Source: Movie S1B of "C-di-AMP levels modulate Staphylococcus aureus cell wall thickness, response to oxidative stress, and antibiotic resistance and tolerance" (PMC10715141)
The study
The authors compare the MRSA strain LAC* with mutants of the enzymes that make c-di-AMP (DacA) or degrade it (GdpP, Pde2), and test growth, oxidative stress survival, cell wall and antibiotic response.

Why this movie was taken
It is the representative movie for the dacA G206S mutant, which carries a point mutation in the c-di-AMP-making enzyme and has less c-di-AMP than wild type; companion movies show wild type, ΔgdpP and ΔgdpP/Δpde2. Cells grow without antibiotic in a mother-machine microfluidic chip: narrow chambers (25 µm long, 1.2 to 1.6 µm wide) set perpendicular to a channel with flowing fresh TSB medium plus 0.01% Tween20, at 37°C. Imaging began 4 to 5 h after loading. Phase contrast, 100× objective, no fluorescent marker. One frame every 2 min for about 5 h; the printed clock reads h:min (00:00 to 04:58). Scale bar 10 µm. Cyan boxes probably mark the filled chambers picked out by the analysis script; the paper does not explain them.

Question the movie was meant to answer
How large are single cells of this mutant, and how much time passes between their divisions?

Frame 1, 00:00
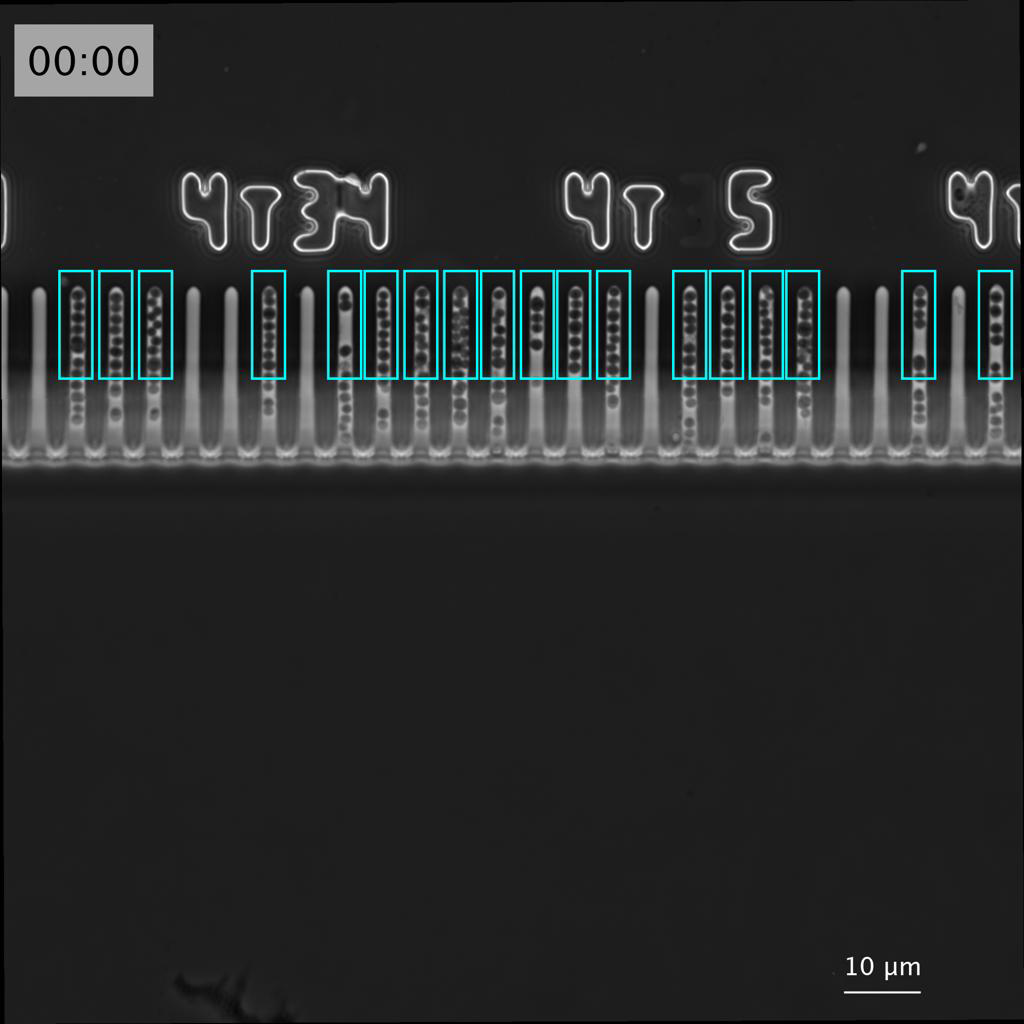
Each chamber holds a small lineage of *Staphylococcus aureus*, spherical cells that look dark in phase contrast because their cytoplasm is dense. A coccus normally enlarges, builds a septum across its middle, then splits into two hemispherical daughters that round up; successive division planes are typically roughly perpendicular. Fresh medium reaches the chambers from the channel, and growth should push surplus cells out of the open ends, so lineages near the closed ends can be followed for hours.

DacA makes c-di-AMP from two ATP molecules, and GdpP and Pde2 break it down. In other work, c-di-AMP restrains potassium and osmolyte uptake, linking it to turgor and the cell wall, and *gdpP* mutants with excess c-di-AMP are smaller. This movie asks whether the low-c-di-AMP DacA G206S mutant changes cell size or division timing.

The cells are intact and probably growing after 4 to 5 h in the chip, though one frame cannot prove growth. Many nearly span their chamber in single file, and touching pairs suggest recent or ongoing division. Size already varies: some chambers hold smaller, staggered cells. Several files contain gaps, so those cells are not yet tightly packed, and the empty chambers probably never captured a founder.

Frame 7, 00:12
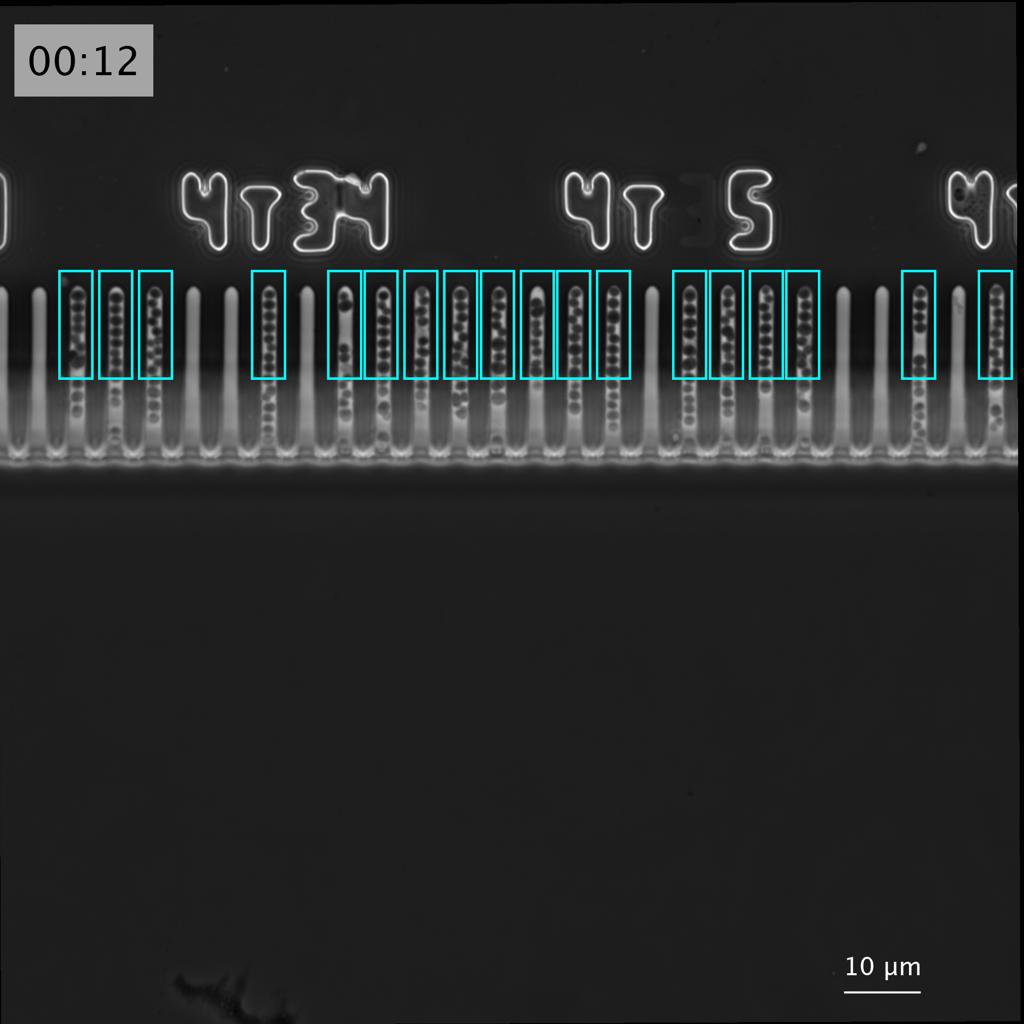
The mutant cells are growing and dividing, which the first frame could not prove. In the last occupied chamber of the row, large cocci separated by gaps have given way within 12 min to more numerous, smaller, staggered cells, as expected when several mothers split and their daughters come to lie side by side or obliquely. A nearby chamber shows the opposite phase: its mixed, staggered cells now form a file of rounder, larger cocci, probably daughters that have enlarged until they span the width.

The size differences noted earlier therefore seem to reflect cell-cycle stage at least partly, rather than fixed differences between lineages. Neighbouring chambers are out of step, while close relatives within a chamber sometimes divide close together, probably because they inherited similar timing. In other work, *S. aureus* daughters pop apart within milliseconds, far faster than this sampling. Too little time has passed to give a division interval, and one file still keeps a wide gap.

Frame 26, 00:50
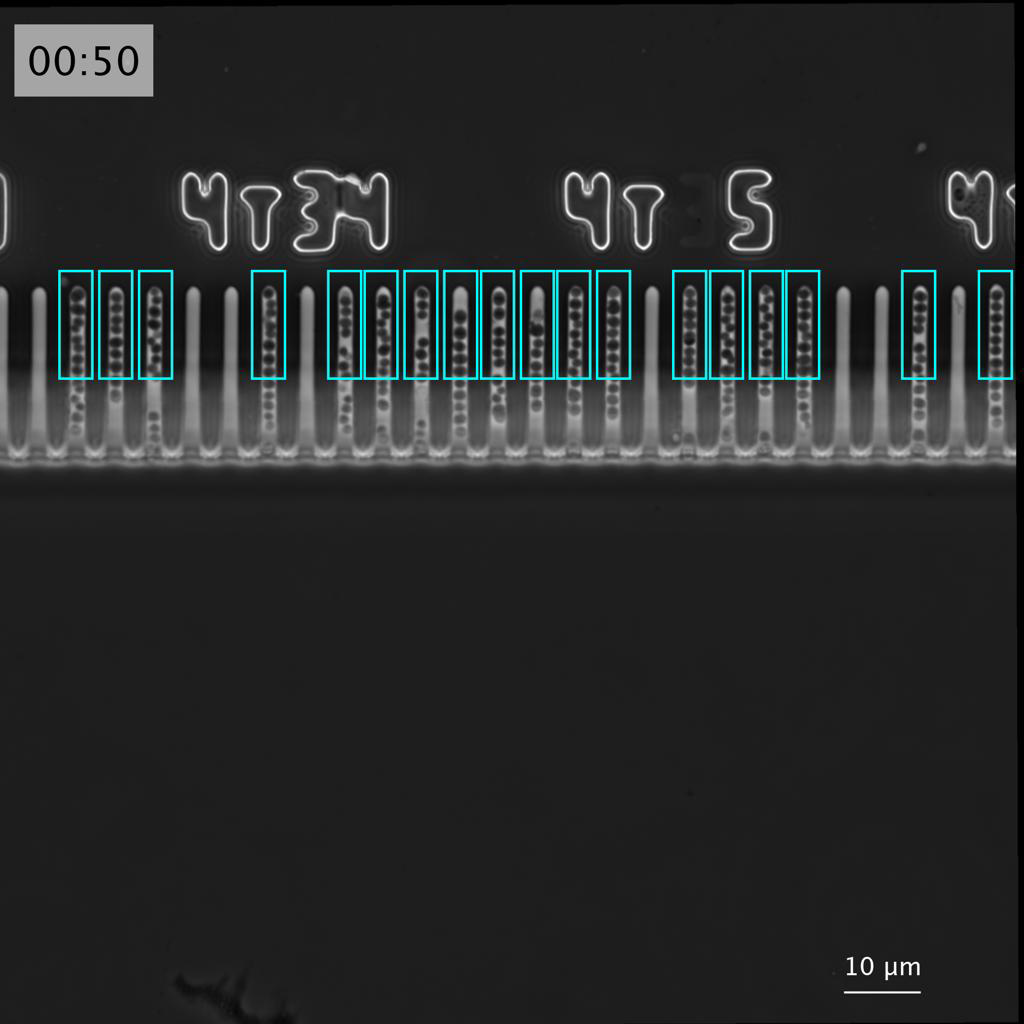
The mutant lineages keep cycling between growth and division, and their chambers now lose cells as well as gain them. In the last occupied chamber, the small, staggered cells had become a file of larger cocci by about 00:26, split again near 00:30, and have since enlarged into single file once more. Other chambers still contain staggered smaller cells, so the lineages remain out of step.

One coccus has probably burst. At the closed end of the sixth chamber of the group of eight, a dark cell becomes a small, pale body between 00:46 and 00:48 while its neighbour stays dark, as expected when a wall fails and dense cytoplasm leaks out.

Despite continued division, chambers have not steadily filled, so cells must be leaving through the open ends. Growth pushing is not the whole explanation, as I first implied: in the fourth chamber of that group the file shifted away from the closed end by 00:44 and left it empty, while its neighbour developed wide gaps. Cocci probably slide loosely, helped by small fluid movements. The cell nearest the closed end is therefore not a fixed mother, and division intervals need frame-by-frame tracking.

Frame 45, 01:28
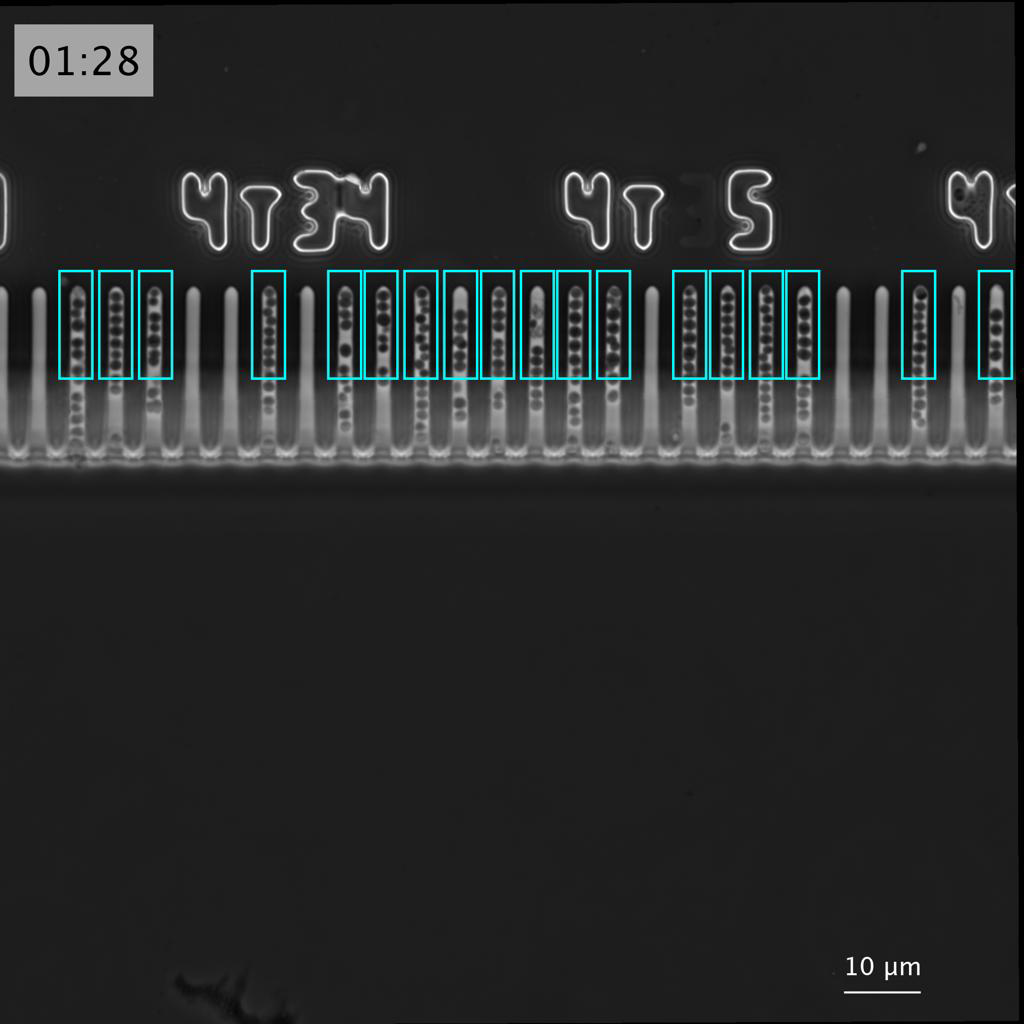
The lineages are still growing and dividing 38 min later, and neighbouring chambers have swapped phases. In the second-to-last occupied chamber, a few large, spaced cocci have become a longer file of smaller, partly staggered cells, so at least one round of division has occurred. The last chamber did the reverse: its long file became fewer, larger cocci, so survivors grew while relatives left, and a gap opened at its closed end. This strengthens the view that much of the size spread reflects cell-cycle stage.

The mid-row chamber that was empty at its closed end still is, although its cells remain full-sized and dark. Growth there probably relieves itself toward the open end, where little resists it.

In the sixth chamber of the group of eight, where the closed-end coccus paled by 00:48, a second, large dark mass next to the remnant has also paled by 01:14, leaving faint textured material and one small dense cell. Two losses of density in place, neither of which recovers, fit lysis better than cells drifting out of focus. Fragile walls under excess turgor could cause it in a low-c-di-AMP mutant, but the movie measures neither. Most cells stay dense.

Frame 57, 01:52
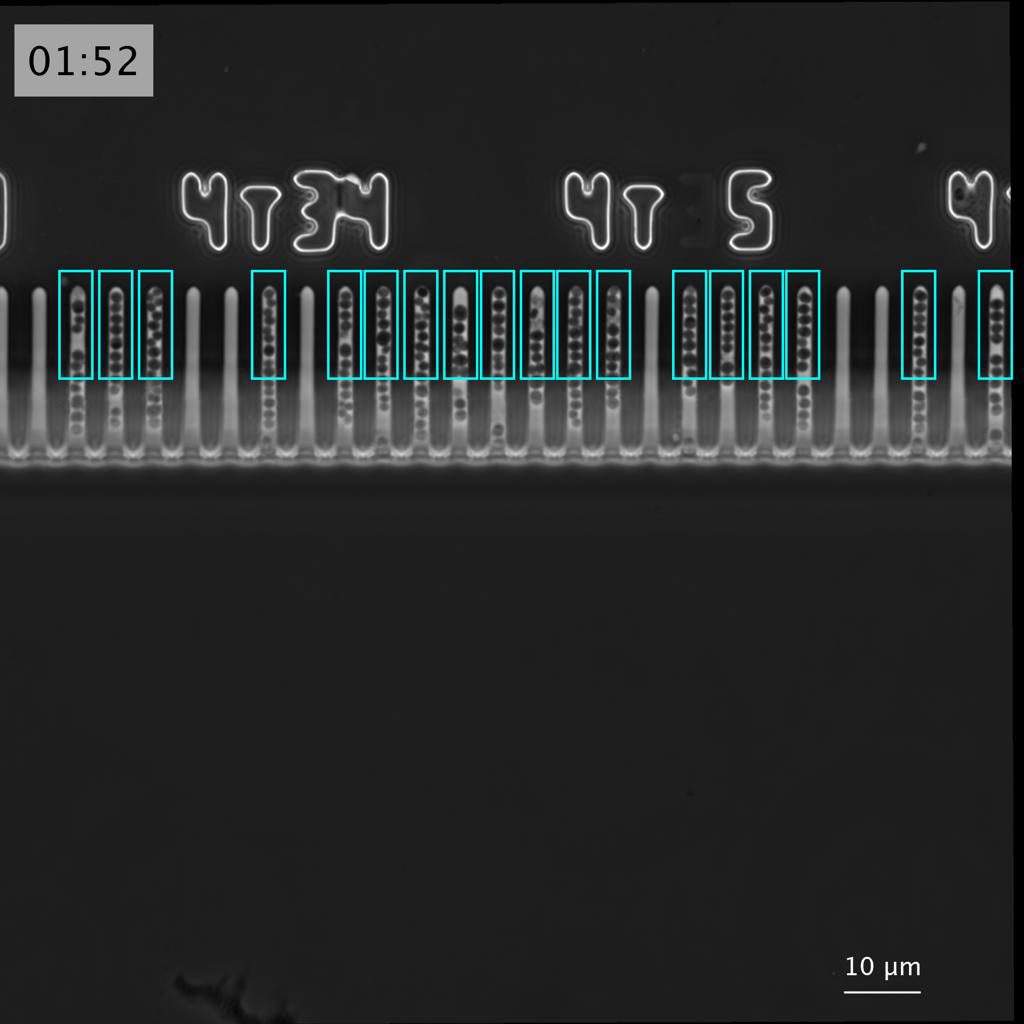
Mothers in several chambers have divided while daughters elsewhere have enlarged. In the last chamber of the group of four, full-width cocci gave way to smaller, staggered cells within about 4 min of 01:28, so several relatives split close together. By 01:52 that chamber again holds a near-single file of large cocci, consistent with daughters regrowing in about 20 min. Exit and reshuffling also alter the file, so this is not a measured division interval. Separation is abrupt at this sampling, whereas regrowth is slow, probably because each daughter must synthesise wall and then a new septum.

The third occupied chamber from the start of the row also went from large, spaced cocci to more numerous, smaller, staggered ones. In the row's last chamber, size and spacing changed too quickly for growth alone, so cells were probably also sliding.

More cells have probably lysed. In the last chamber of the group of eight, one coccus grew from about 1.4 to 1.8 µm along the chamber between 01:30 and 01:42, then was only pale, textured material at 01:44, so an overgrown cell seems to have burst. In that group's first chamber, a small dense coccus paled between 01:48 and 01:50.

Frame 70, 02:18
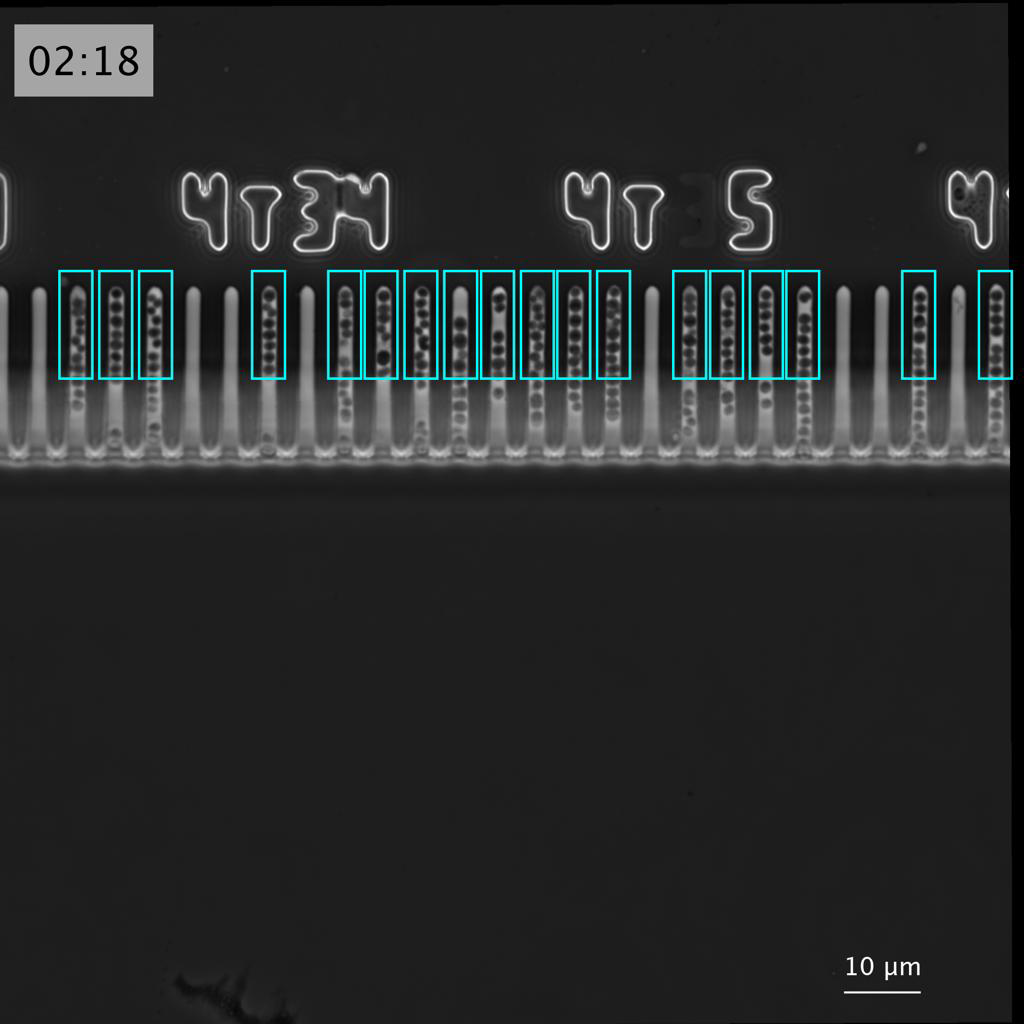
The lineages continue through another division phase, and loss of cells now reshapes some files as strongly as division does. In the second chamber of the group of four, full-width cocci held single file until 02:04; one outer coccus split into offset daughters by 02:06, others followed, and the closed-end coccus split by 02:16. These relatives therefore divided over about 10 min rather than together. The third chamber did the reverse: its small, staggered cells became a shorter file of large cocci over 26 min, as slow wall growth enlarged daughters while others left.

In the fifth chamber of the group of eight, a gap opened by 02:00, leaving one coccus at the closed end. Sliding explains this better than growth. The last chamber's closed-end gap has filled, so my suggestion that growth leaves such gaps open does not hold everywhere.

In the first chamber of the group of eight, two more cocci go pale in place, by 02:06 and by 02:18, and neither recovers. The second had stayed large and undivided for nearly an hour, so arrest may come before lysis. An unusually large, dark coccus in that group's second chamber also shows no visible split. Cell-cycle stage may therefore not explain all size variation.

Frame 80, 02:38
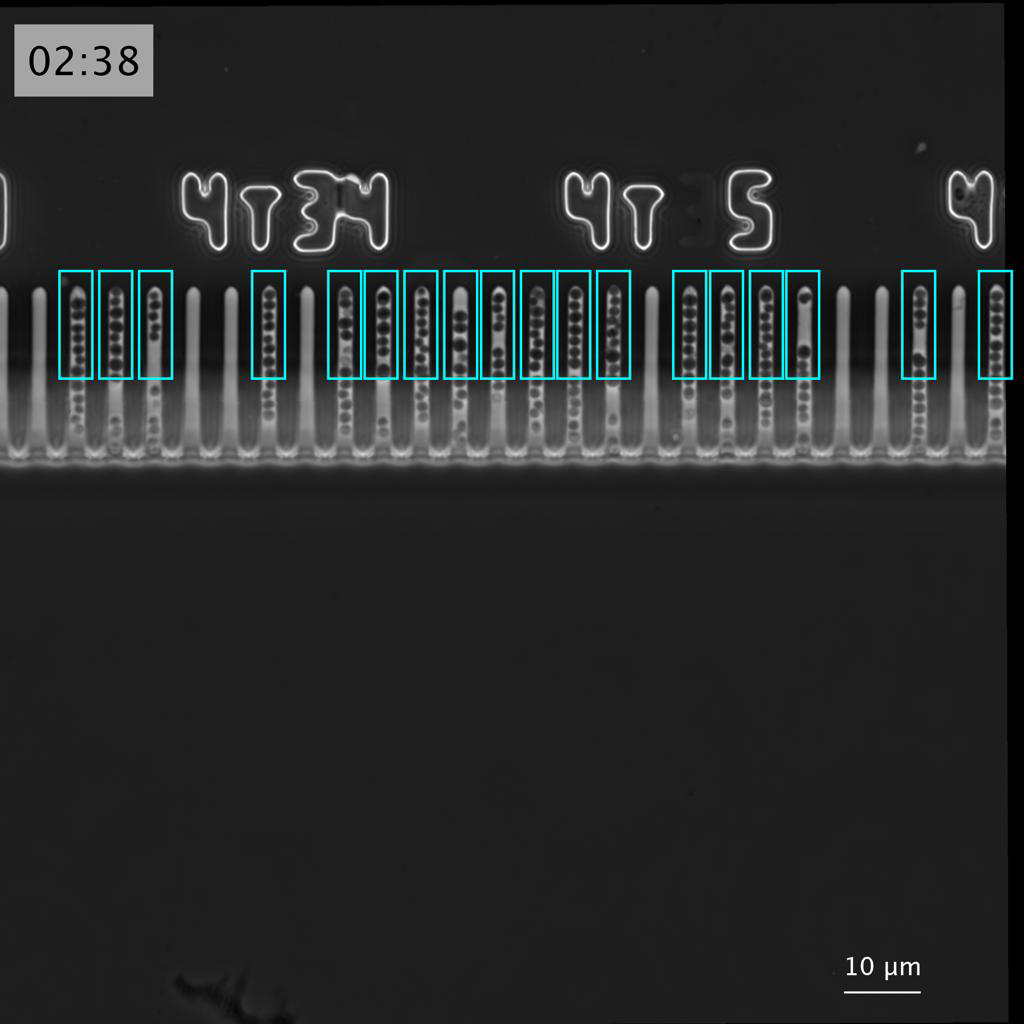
The lineages keep alternating between abrupt division and slow regrowth, while outward movement isolates some cells. In the third chamber of the group of four, large cocci became smaller, staggered cells by 02:28, so several relatives probably split within about 10 min. The first chamber did the reverse: its uneven daughters became a file of full-width cocci, as expected while they build new wall. In the row's last chamber, a few large cocci gave way to smaller cells between 02:28 and 02:32, and these are already rounding up.

In the fourth chamber of that group, one coccus stays at the closed end while the file below recedes and the gap widens. I see no pale remnant in the gap, so sliding fits better than lysis. Its isolation makes this cell easier to follow: it shows no visible split for 20 min. That is only a minimum for its interval, because phase contrast could miss a completed septum before separation.

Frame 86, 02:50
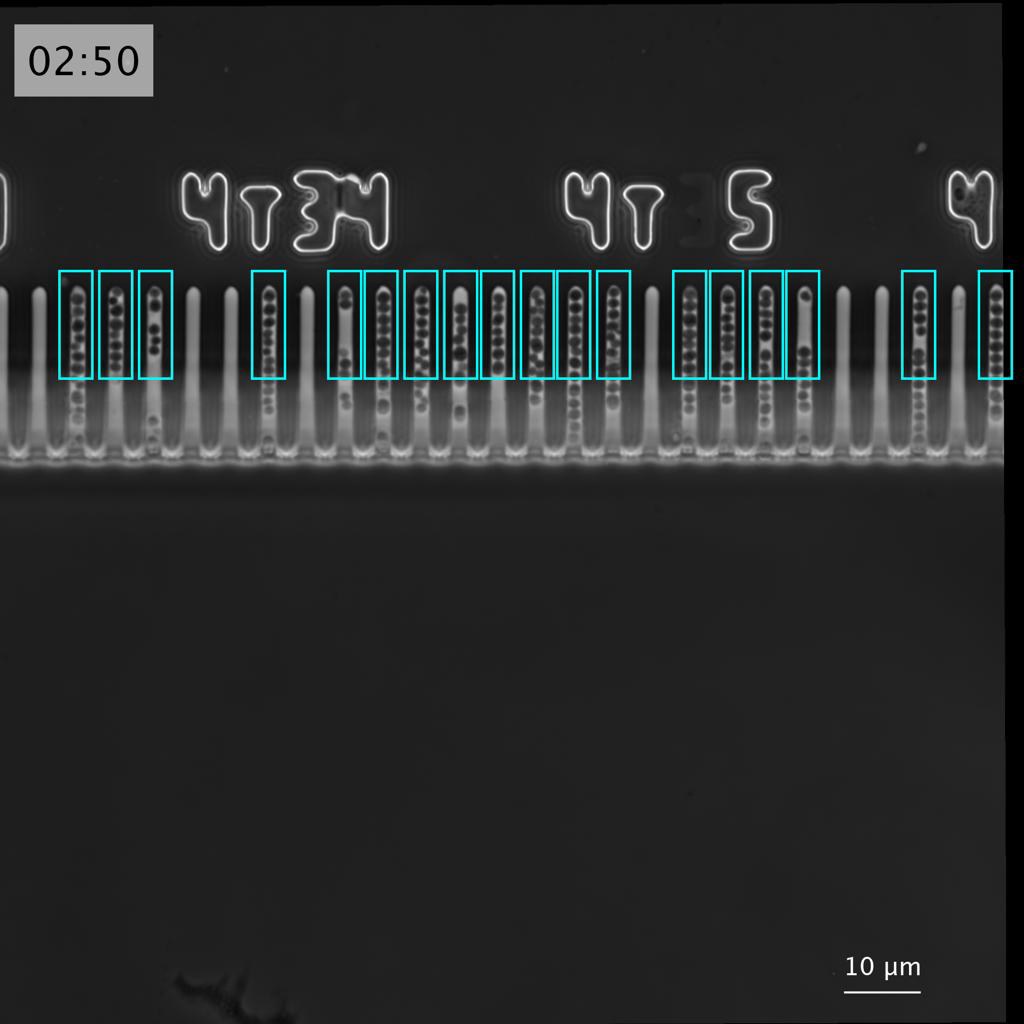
The mutant cocci keep regrowing after division, and sudden file movements carry relatives away. In the third chamber of the group of four, the small, staggered daughters seen since about 02:28 have become a single file of larger cocci, so regrowth again takes roughly 20 min; its closed-end coccus had already split into a touching pair by 02:42. The row's last chamber agrees: daughters formed by about 02:32 now nearly fill its width. In the second chamber of the group of eight, large cocci have split one after another since about 02:42, giving a longer file of smaller cells.

The first chamber of that group lost most of its upper file, pale remnants included, within about 2 min, by 02:48, leaving a touching pair at the closed end. A dark body just outside its mouth at 02:44 is probably a departing cell, more direct evidence that cells leave into the channel.

The isolated coccus in the group of four now has an uneven outline and has begun to pale. It may be splitting, roughly 30 min into my watch on it, but daughters are not clearly resolved.

